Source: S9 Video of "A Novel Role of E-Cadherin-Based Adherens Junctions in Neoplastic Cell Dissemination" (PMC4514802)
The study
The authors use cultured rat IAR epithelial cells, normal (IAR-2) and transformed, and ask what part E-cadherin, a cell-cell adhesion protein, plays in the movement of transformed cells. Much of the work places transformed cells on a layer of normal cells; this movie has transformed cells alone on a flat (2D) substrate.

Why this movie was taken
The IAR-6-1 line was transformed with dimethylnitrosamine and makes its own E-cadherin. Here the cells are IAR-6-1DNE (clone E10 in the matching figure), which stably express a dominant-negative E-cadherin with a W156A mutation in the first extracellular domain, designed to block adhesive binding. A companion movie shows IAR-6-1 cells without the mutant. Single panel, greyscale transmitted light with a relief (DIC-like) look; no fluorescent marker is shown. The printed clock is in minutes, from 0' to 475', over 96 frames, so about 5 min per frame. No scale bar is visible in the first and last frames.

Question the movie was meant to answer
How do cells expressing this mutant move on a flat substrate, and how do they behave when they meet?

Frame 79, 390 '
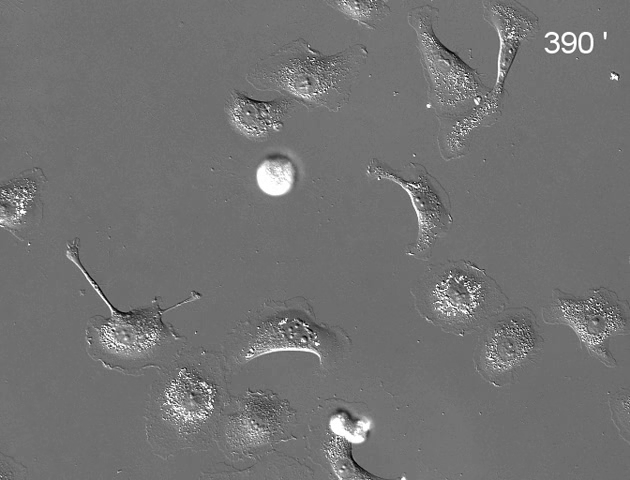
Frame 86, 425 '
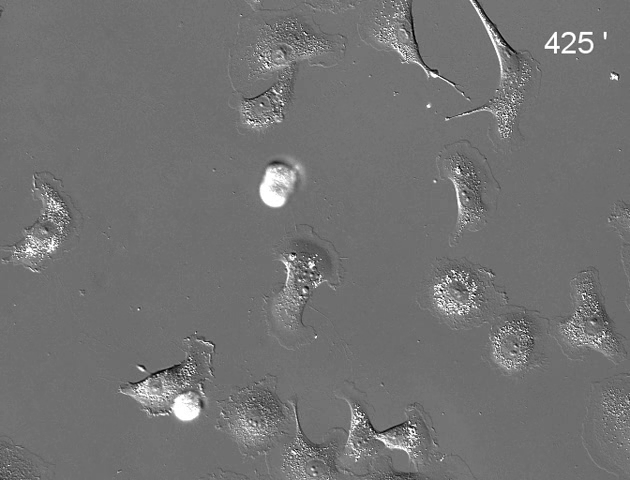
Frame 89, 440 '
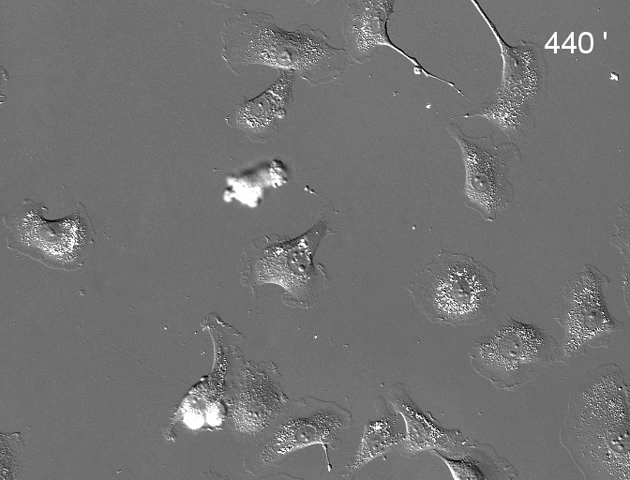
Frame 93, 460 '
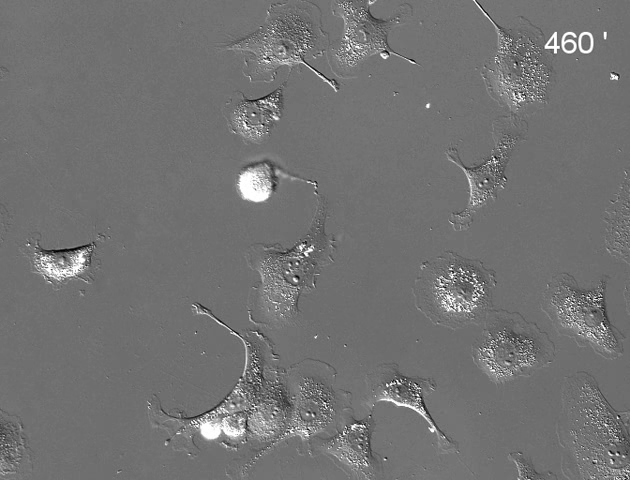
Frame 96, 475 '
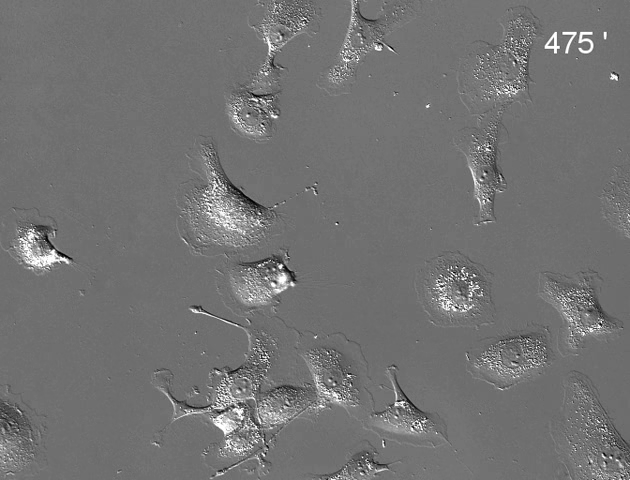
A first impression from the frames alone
The larger lobe appears to switch sides before the furrow regresses. Seen: at 430 min the lower-left lobe is small and blebbed beside a larger upper-right lobe. By 440 to 445 min the lower-left lobe is the large one and the upper-right end is small and heavily blebbed. By 460 min there is one sphere. Inference: cytoplasm may have been squeezed back and forth through an open furrow, so failure could come from unbalanced polar contraction and not simply a weak ring. Established: lobe shape oscillations occur in other cells when cortical tension is unequal at the two poles, and polar blebs can release such pressure. The notes describe regression but not the reversal in lobe size.

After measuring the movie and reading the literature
A failing division shifts its bulk to one side
In one rat cell of four whose division was followed in this movie, two roughly equal halves began to form, then within about five minutes most of the visible outline lay on one side and the halves merged into a single cell.

Of four divisions followed in this movie, one fails. The other three give two daughters, as do two clear divisions of parental cells in S8. Everything below therefore describes one cell.

A large, motile cell near the centre rounds up, stays round from about 380 to 420 min and starts to cleave at 425 min. At 430 min it has two lobes with a visible neck and blebs at both poles. By 460 min it is a single sphere trailing a thread, and by 465 min one cell spreads.

The tests that would settle the cause cannot be run on this file: there is no z-stack, no membrane, myosin or chromatin marker, and only one frame in five minutes. What can be tested is the size reversal, and it holds. The lower-left share of the outline is 0.41 and 0.38 at 430 and 435 min, then 0.66 and 0.75 at 440 and 445 min. The step of 0.28 has non-overlapping ranges, against a largest control step of about 0.09. Drift is negligible and no frames repeat.

Several measurements cut the other way. Single control settings spread as widely as 0.24-0.73, so one frame's share proves little. At 430 min the smooth bodies are almost equal, and the upper-right side looks larger mainly because of its blebs. The small blebbed end seen later looks like that same cluster by eye, but an automatic texture tracker strays. Total outline changes little across the reversal itself, yet is not conserved at 450-455 min, which leaves room for a roll or tilt.

Furrow regression with a single transfer of contents to the lower left is the best reading, about 60%. Roll or tilt is about 20%, and pumping by unequal polar contraction that causes failure about 15%. Back-and-forth motion is not shown: the share dips at 450 min, but the neck is too shallow to place. Whether contraction broke the furrow or contents followed a failing ring is untested, as is any role of the mutant E-cadherin.

The source paper does not discuss division here; Fig 6A shows the sphere at 460 min without comment. The nearest opened paper reports polar blebbing with furrow regression in CLIC-deficient cells, and unequal pressure is already a stated route to failure. What remains is one coarsely sampled example of a known kind of event.

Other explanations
1) Unequal polar contraction pumps contents between lobes and causes the failure (about 15%). For: large bleb clusters, a fast step, the possible re-expansion of the upper-right side at 450' (0.57, 0.47-0.73). Against: no resolved second reversal. Needed test (20-30 s imaging with myosin or membrane reporter) cannot be run.
2) Roll or tilt, one body swinging over or under the other (about 20%). For: cell out of focus and loosely attached; long axis turned from about 50 to 25 degrees between frames 87 and 88; frame 90 has a two-humped lower edge; area is not conserved at frames 91-92. Against: area changes by only -4% to +5% at the reversal (frames 88-89, thresholds 16-32), and the bleb cluster stays at the upper right by eye. Needed test (z-stack) cannot be run.
3) Relabelling: the furrow is already gone by frame 89 and the later neck is the base of the bleb cluster. A variant of the best explanation that these frames cannot separate from it; 'lobe switched sides' would then be loose wording.
4) A daughter detached or stayed hidden (under 5%). Against: one cell spreads and no second body appears.
5) Failure due to the mutant E-cadherin: untested; 3 of the 4 mutant divisions followed completed normally.

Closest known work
Nearest opened: PMC6933522 (passages). CLIC1/CLIC4 double-knockout cells show abnormal polar blebbing and late furrow regression giving multinucleated cells. Same: polar blebs with regression. Differs: defined knockout, F-actin reporter, counted cells; the passages read do not describe a lobe-size reversal.
PMC8065111 (passages): states from earlier work that unequal pressure between the halves destabilises the furrow and cytokinesis fails, and that polar blebs relieve imbalance. This is the first reader's mechanism already in print, in other cells.
PMC6784142 (passages): review; no lobe oscillation in the passages returned.
PMC3742740 (abstract only): integrin adhesion at the furrow needed for cytokinesis; a lead only.
Sedzinski et al. 2011, on polar contractility and shape oscillation, is recalled from memory and was not retrieved.
Left as new: only that one such event occurs in one IAR-6-1DNE cell.

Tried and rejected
Automatic neck finding: failed on controls and on several focal frames. Brightness-only lobe areas: saturated, kept as a cross-check at 430-435' and it weakens the size difference at 430'. Texture peak as a bleb-cluster tracker: strays between features, does not prove continuity. Drift or repeated frames: excluded. Pre-existing binucleation: one nucleus with several nucleoli seen beforehand, ploidy unknown. Other rounded S9 cells (frames 5-8 left edge, 62-67 right edge): round and respread with no convincing division, so not counted. Repeated back-and-forth motion: not established.

